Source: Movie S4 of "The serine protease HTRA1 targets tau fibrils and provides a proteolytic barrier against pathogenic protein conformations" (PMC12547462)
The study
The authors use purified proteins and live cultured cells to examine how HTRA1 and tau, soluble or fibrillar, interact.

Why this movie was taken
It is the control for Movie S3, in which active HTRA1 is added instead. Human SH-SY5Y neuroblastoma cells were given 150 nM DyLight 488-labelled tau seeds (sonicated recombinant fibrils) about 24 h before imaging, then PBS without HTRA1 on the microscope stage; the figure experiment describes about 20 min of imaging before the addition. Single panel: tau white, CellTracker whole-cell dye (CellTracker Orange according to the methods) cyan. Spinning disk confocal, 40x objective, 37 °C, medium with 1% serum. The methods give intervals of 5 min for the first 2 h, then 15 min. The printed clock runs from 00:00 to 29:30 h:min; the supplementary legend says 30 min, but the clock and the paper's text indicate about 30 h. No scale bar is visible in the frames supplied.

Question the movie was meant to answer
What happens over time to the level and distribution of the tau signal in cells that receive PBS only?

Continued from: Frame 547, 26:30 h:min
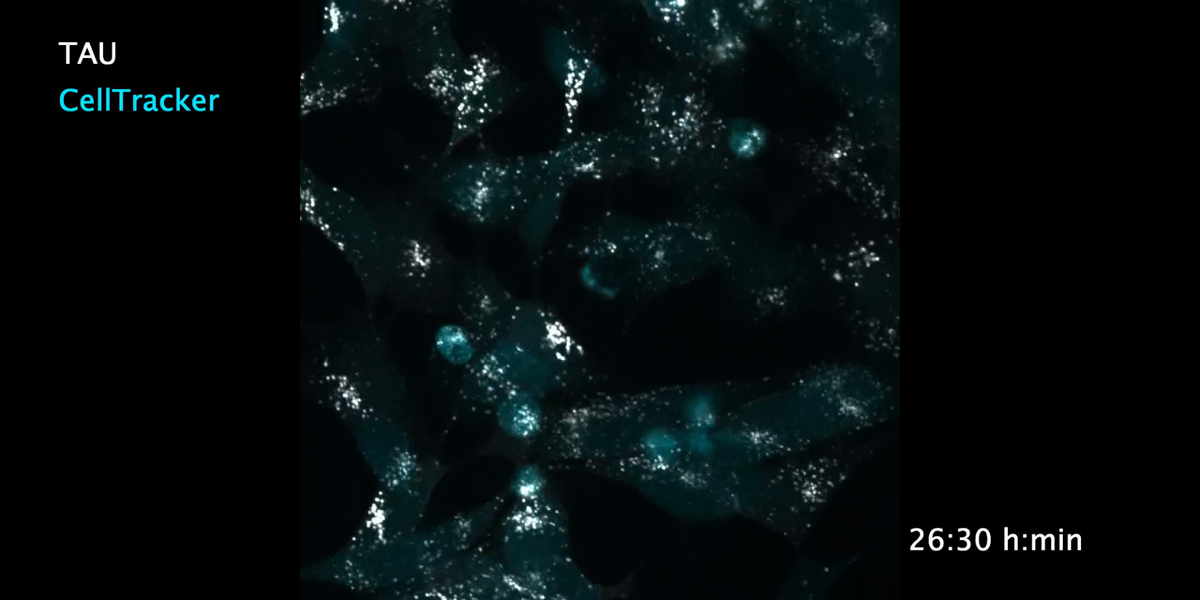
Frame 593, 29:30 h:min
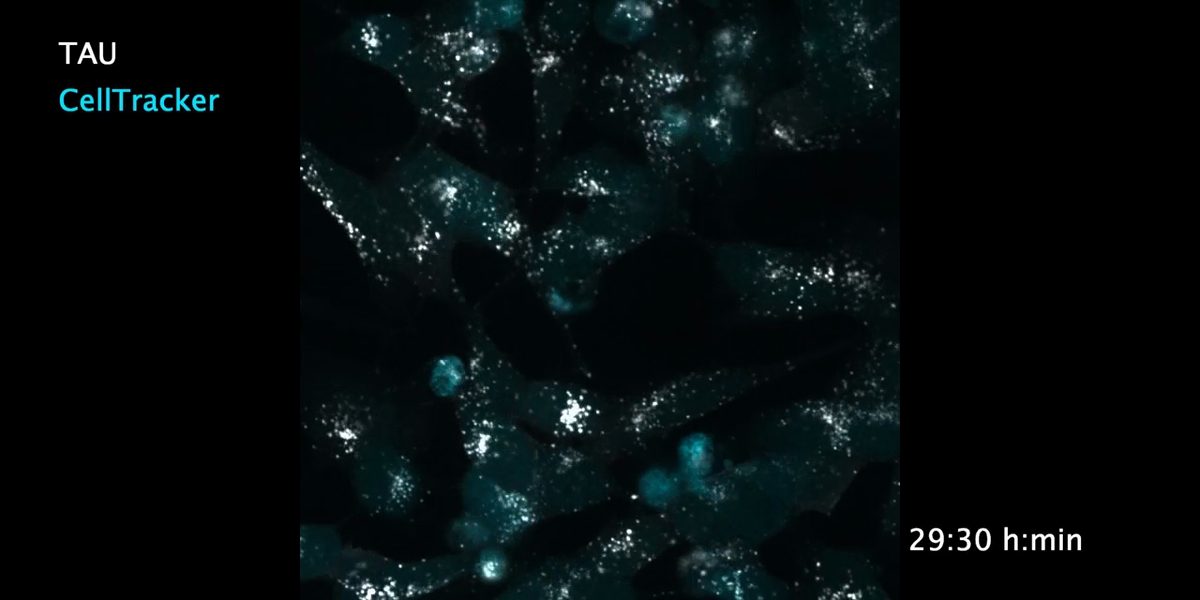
The cells end the recording as they began, with abundant punctate tau, while motility and contact remake the layer once more. Below the central gap, a tau-rich cell spreads upward by 28:30 and rejoins its neighbours, probably through actin-driven protrusion. The two round, tau-bearing bodies above it shift to its lower left, more likely pushed aside than dividing. The sphere at the group's left edge stays uncleaved throughout, making ordinary mitosis unlikely. Another appears at the bottom by 27:30 and gives way to a flatter cell at 29:30; mitosis is possible, daughters unresolved.

In the upper group, the tau row stretches down a long process by 27:00, then disperses from 28:00. A thin, puncta-bearing thread spans the gap at 29:00 to 29:30. The crescent brightens again at 27:30 to 28:00 before fading, so its earlier dimming was not simply dye loss.

Over 29.5 hours with PBS, movement, division and probable cell death redistribute labelled tau without layer-wide clearance. The field's punctate signal dipped by about a sixth in the first six hours and now stands about a tenth above its start, whereas CellTracker in the cells has fallen by over a third. Slow degradation balanced by continued uptake, or masked by compaction and focus, cannot be excluded.

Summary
SH-SY5Y cells loaded with tau seeds keep the label in discrete puncta, probably mostly endolysosomes whose proteases cope poorly with fibril cores, although surface-bound seeds cannot be excluded. At 00:00 the load already differs widely between neighbours. Dividing cells hand their puncta to daughters: a division at 04:30 looks unequal, one at 06:15 puts puncta in both daughters, one at about 07:00 looks more even after a roughly three-hour rounding, and another takes about an hour (08:15 to 09:00). Probable divisions follow at 13:15 and 17:30. Puncta often scatter in the mitotic spheres and regroup in the daughters, probably by dynein transport.

From about 08:15 a few cells shrink, brighten and sometimes balloon, probably dying, while tau-bearing remnants persist. From about 13:00 to the end, cells repeatedly retract, migrate, and break and remake bridges across the gaps, carrying puncta in bodies, processes and threads. At 29:30 tau is still abundant and punctate; the system has moved, divided and repacked its cargo rather than clearing it.

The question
With PBS only, the tau signal persists for 29.5 hours and stays punctate while its position changes with cell shape, division and migration. The field's punctate signal dips by about a sixth between 01:30 and 06:00, recovers, and ends about 10% above its start; the blank tau field at 21:15 was a focus shift, reversed by 21:30. The same measurement on Movie S3, where HTRA1 was added, falls by about four fifths, most of it in the first 10 to 12 hours. The control therefore shows that time, imaging and the cells' own handling do not produce such a loss. Limits remain: each is one field of displayed intensities, the two start with different loads, cells enter and leave the plane, and modest degradation balanced by uptake could be missed. The label does not show whether tau remains fibrillar.

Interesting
1. CellTracker in the cells falls by over a third by 29:30 while punctate tau does not fall. Movie S3 loses about as much CellTracker, so the dye's decline does not depend on what happens to tau. Division, leakage or bleaching could dilute the cytosolic dye while tau remains trapped in compartments. I am sure of the dimming, not of its cause. Measuring both signals per cell in z-stacks, with unseeded and reduced-exposure controls, would test this.

2. Mitotic rounding ranged from under an hour to about three hours, and tau inheritance was sometimes uneven. A cell that later collapsed lay where the slowest division's daughters had spread, and may have been one of them. Cargo load might slow division or create high-load and low-load lineages, but these are few cells in one plane. Tracking many seeded and unseeded divisions in 3D, with chromosome and lysosome markers, would separate load from chance or imaging stress.

3. Labelled tau outlasts probable cell death: a cell that collapsed by about 10:15 left a fragment that probably drifted free at 23:30 and still carried tau puncta at 27:30. Apparent engulfments were not confirmed, and contacts often reversed. Dead cells could therefore be a lingering seed source. I am fairly sure the puncta persist, less sure that the fragment is one body throughout. A death dye, recipient cells with a separate label, and an engulfment inhibitor would test transfer.

